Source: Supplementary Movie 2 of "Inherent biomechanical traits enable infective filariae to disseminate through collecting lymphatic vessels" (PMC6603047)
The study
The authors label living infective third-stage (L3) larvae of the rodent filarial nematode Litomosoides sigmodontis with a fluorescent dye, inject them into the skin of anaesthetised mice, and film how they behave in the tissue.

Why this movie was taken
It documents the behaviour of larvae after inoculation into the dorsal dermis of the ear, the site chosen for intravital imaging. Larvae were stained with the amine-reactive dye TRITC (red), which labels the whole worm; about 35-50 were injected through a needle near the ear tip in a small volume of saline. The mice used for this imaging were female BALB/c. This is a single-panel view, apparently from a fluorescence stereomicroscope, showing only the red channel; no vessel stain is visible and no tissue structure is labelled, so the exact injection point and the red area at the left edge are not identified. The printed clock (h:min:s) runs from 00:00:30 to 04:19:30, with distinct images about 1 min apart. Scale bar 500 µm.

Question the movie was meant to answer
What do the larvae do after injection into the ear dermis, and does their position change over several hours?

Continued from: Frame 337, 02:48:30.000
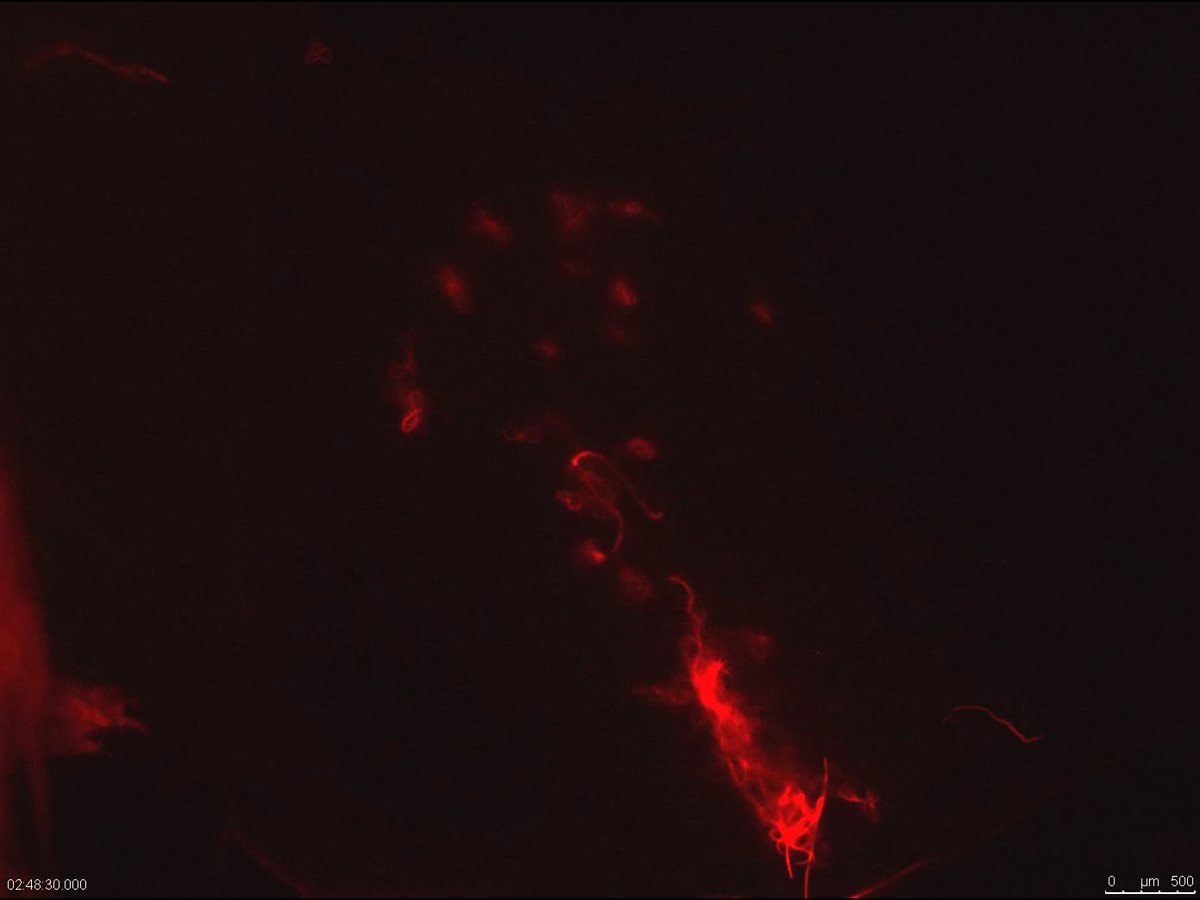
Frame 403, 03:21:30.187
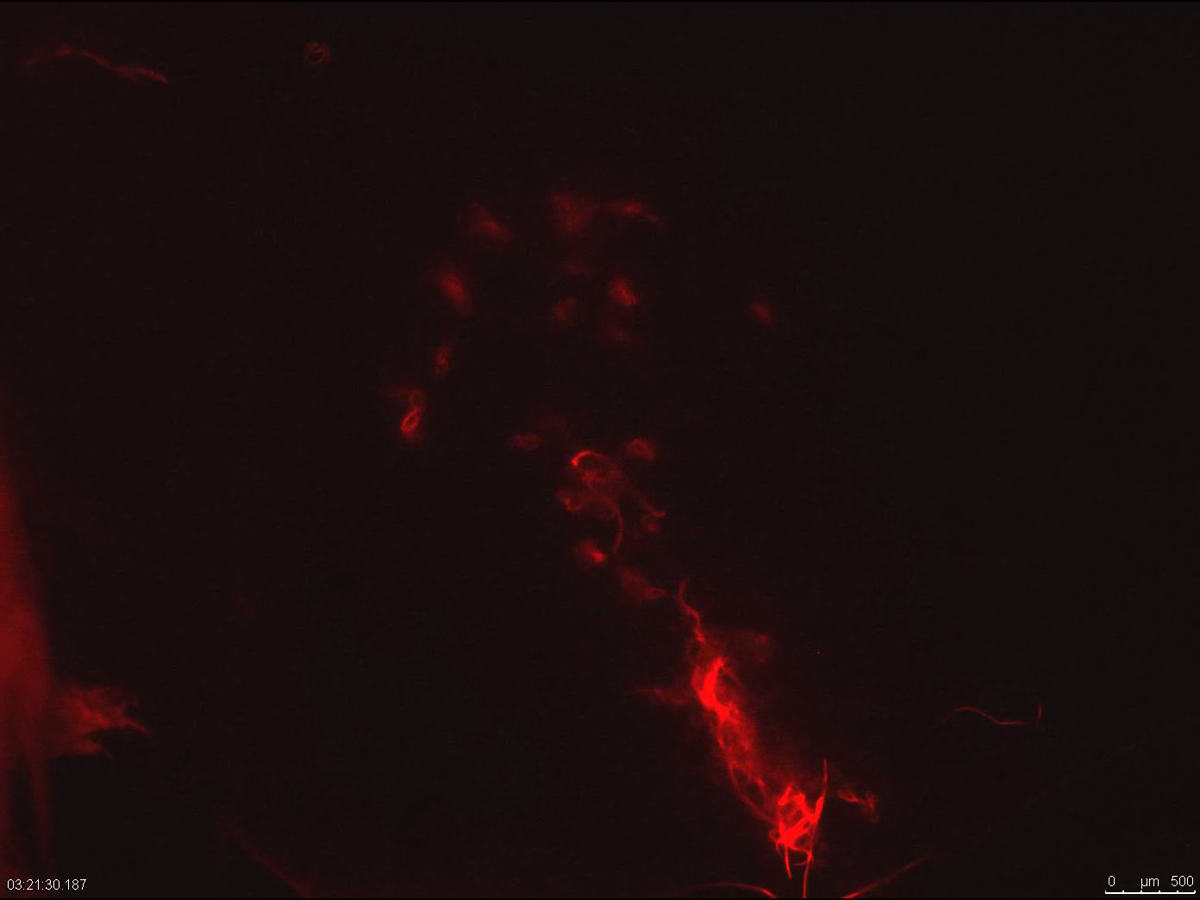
A thin larva has now probably left the crowded deposit. At 2:53:30-2:54 it branched from beside the protruding worm, and by 2:54:30 it lay clear of the deposit, across the free ends of the central pair about 0.4 mm away, while the protruding worm stayed put. It then shuttled back and forth in the gap, stretching, looping and sometimes touching the protruding worm again, with whole poses changing each half minute. From about 3:12 it moved in among the pair, and it has since lain folded within their curve. Its route runs along the line of larvae leading away from the deposit, which suggests the open cleft left by needle or fluid rather than fresh tunnelling.

The central pair itself largely kept its outline; its straight limb blurs mainly where the newcomer crosses it. At 3:19:30 another thin body lay in the gap while one was still folded among the pair, so a second larva may be following.

The larva next to the looped one shifted about 0.2 mm by 3:21, while the haze at the looped larva stayed, so these are separate bodies. The wanderer moved about 0.2 mm back and forth. The isolated larva still bends about its fixed end.

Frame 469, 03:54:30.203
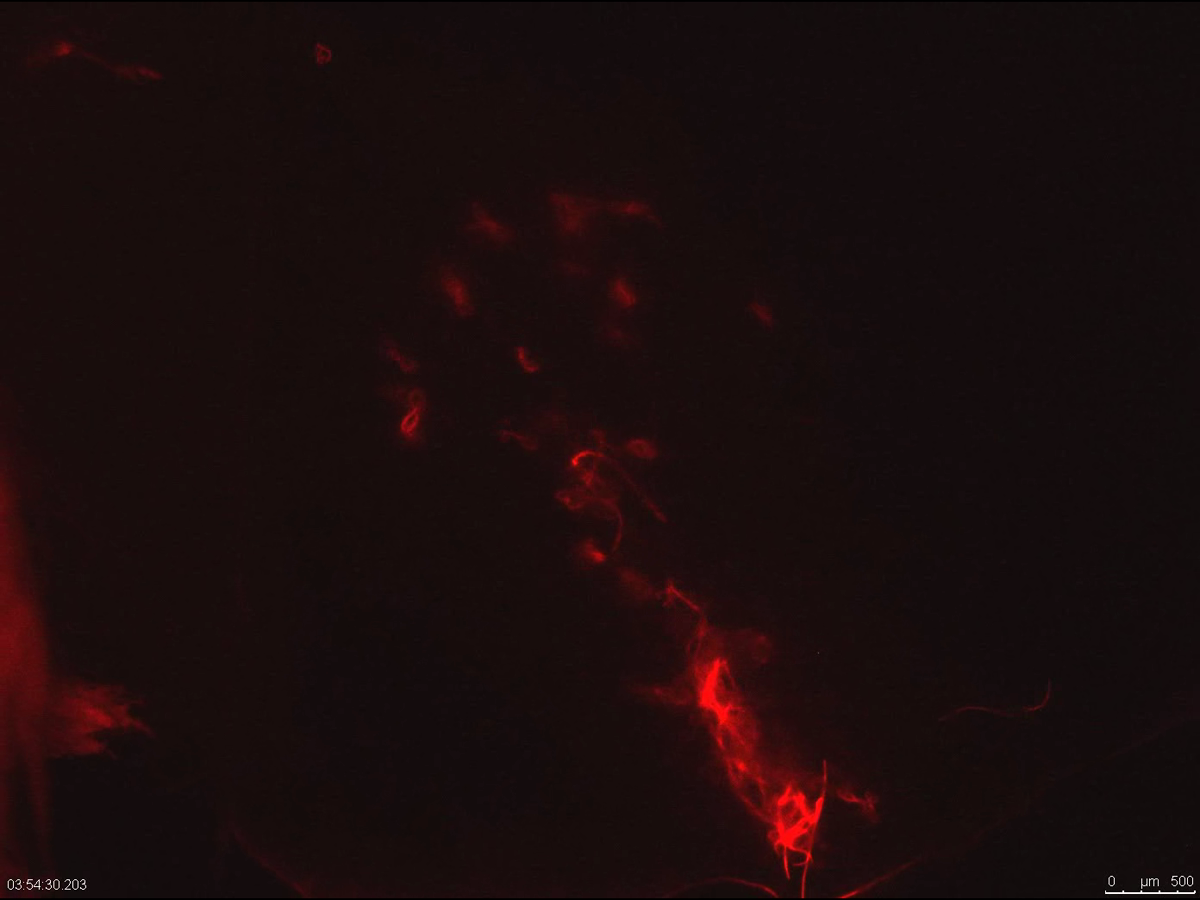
The larva that probably left the deposit has come out on the far side of the central pair. It stayed folded inside their curve until about 3:31, then emerged beyond it from 3:33 and by 3:35-3:40 reached some 0.3-0.4 mm farther, with its rear still among the pair. Its front now lies roughly 1 mm or more from the deposit's inner end, a net advance of about a body length or more, if it is one worm throughout. It has since drawn back toward the pair and reaches out again, so even this traveller advances by repeated probing.

A second thin worm left the exit at about 3:36:30, beside a protruding worm that kept its place. At 3:44-3:45:30 it spanned the gap to the central pair, and by 3:51:30 it was back alongside the first as two parallel bodies. Excursion and recoil therefore belong to this second worm, not to a stretching of the first.

The wanderer among the inner larvae left its place after 3:32, lay about 0.4 mm toward the looped larva by 3:38, then shifted 0.2 mm toward the central pair and sharpened. The larva next to the looped one moved about 0.2 mm sideways after 3:43. The isolated larva bent about its fixed end.

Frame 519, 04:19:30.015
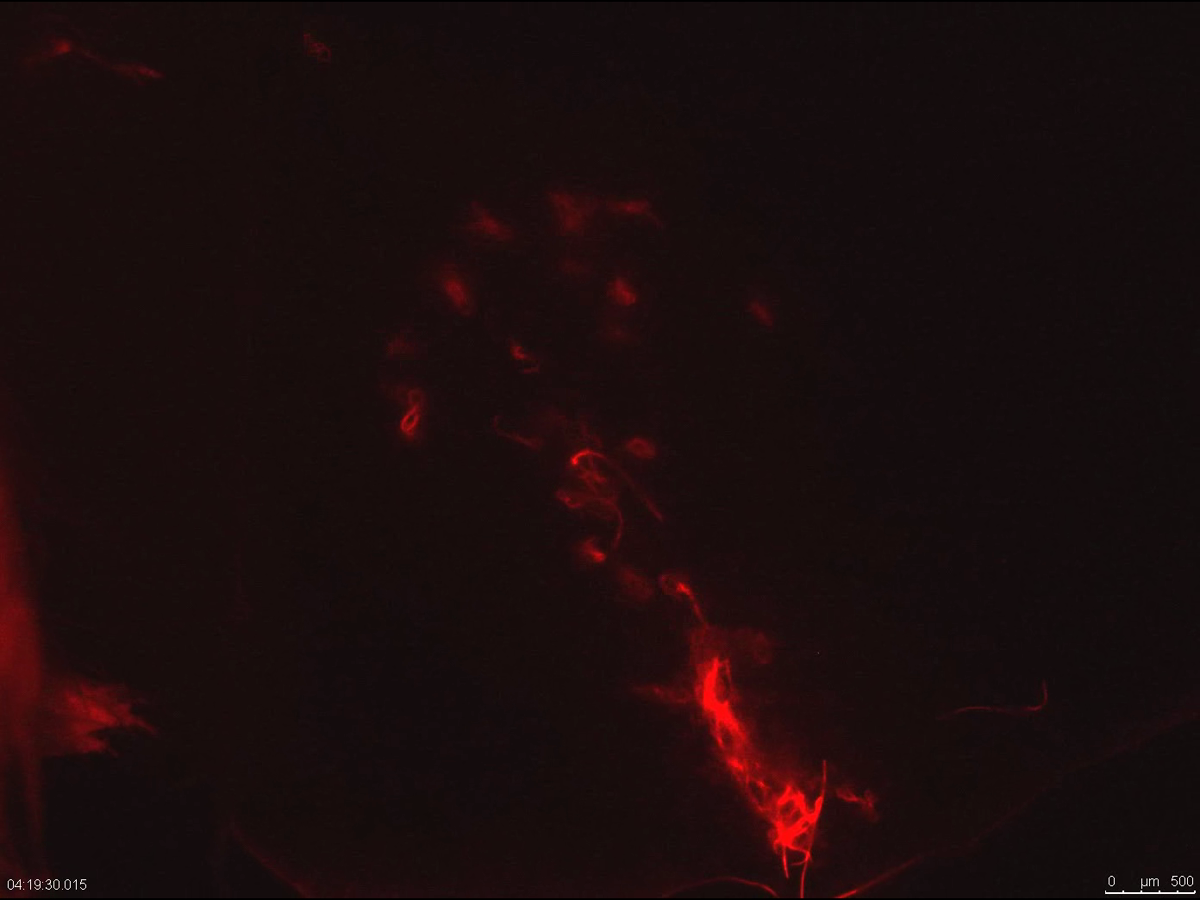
The movie ends at four hours 19 minutes with larvae still moving, and most remain close to where they began. Beyond the central pair, a long thin body repeatedly stretches out and withdraws; at 4:02, 4:04:30, 4:13 and 4:17:30 it spans about 0.4-0.5 mm and reaches the wandering larva. It is probably the worm that came from the deposit, now probing ahead along the line of larvae. The wanderer only flexes, ending where it was at 3:54. The central pair keeps its outline.

At the deposit's exit the protruding worm curls its tip into a ring and finishes near its earlier place. A second thin body lies free beside the blurred larva at 4:03-4:05 and is back at the exit by 4:07, so it still goes out and returns. The farthest larva opened into a loose double loop.

The isolated larva has slowed: its free end stays hooked in nearly every view, and it changes pose about half as much between images as earlier. Tiring, a cooled ear, anaesthesia or light exposure could each do this. Travel has been local, so confinement probably limits most larvae, and without a vessel stain lymphatic entry cannot be judged.

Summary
Infective *L. sigmodontis* larvae bend by contracting longitudinal body-wall muscle against a pressurised body cavity and elastic cuticle; to travel, they need purchase on their surroundings. TRITC shows where each worm lies, and at 00:00:30 they were already spread over several millimetres, so needle flow and early crawling cannot be separated. By 00:06:30 some were clearly writhing. Worms at the deposit's inner end reached out up to about 0.4 mm from 14 minutes and drew back repeatedly for over two hours. At 2:53:30-2:54:30 one thin larva probably broke free, shuttled in the gap beyond the deposit, threaded among the central pair from about 3:12 and came out beyond them at 3:33-3:40, about a body length from its exit. A second worm went out and came back. The isolated larva bent vigorously for most of the movie with one end held, and slowed near the end. One inner larva wandered about 0.4-0.5 mm and back. The central pair kept its outline. Most larvae stayed where they began.

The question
After inoculation, many larvae stay alive and bend, coil and probe, but most barely change position over four hours; the 00:00:30, 01:32:30 and 04:19:30 frames show nearly the same scatter. Two exceptions are real but local: the inner wanderer, and the late traveller from the deposit, whose advance of 1 mm or more follows the existing line of larvae. The isolated larva's centre shifted about 0.4 mm, but its held end moved less than about 0.1 mm, so that shift is unfolding, not migration. In another experiment by this group about half the larvae were still at an ear inoculation site after 3 hours, and labelled larvae migrated in dermis for at least 8 hours (PMC6978462), so neither staying nor late movement is surprising. The answer holds for the visible worms in this ear; larvae leaving the focal plane could be missed, vessels are unstained, and anaesthesia, cooling or light may have reduced migration.

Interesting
First, the isolated larva pivots about one fixed end from about 2 minutes to the end. I am confident of the fixed end, unsure whether matrix grips it or it is lodged at another depth. Image fibres by second-harmonic imaging while the worm bends, and film larvae in collagen gels of graded pore size.

Second, departure from the deposit began only after 2:50, and the leaver followed the chain of larvae rather than entering fresh tissue. This suggests the needle or fluid cleft acts as both trap and corridor, in line with the authors' description of injected worms held in the injection channel. I am fairly confident that a worm left, less so that one animal made the whole journey. Inject differently dyed larvae with a tracer that marks the cleft.

Third, activity changes with time. Movement inside the deposit fell by about half between the first half hour and two hours, while its exit was quietest at about 2:00-2:30 and then became busy again. Fatigue, cooling, anaesthesia depth or light exposure could contribute. Vary illumination, control ear temperature, and score each larva before and after.

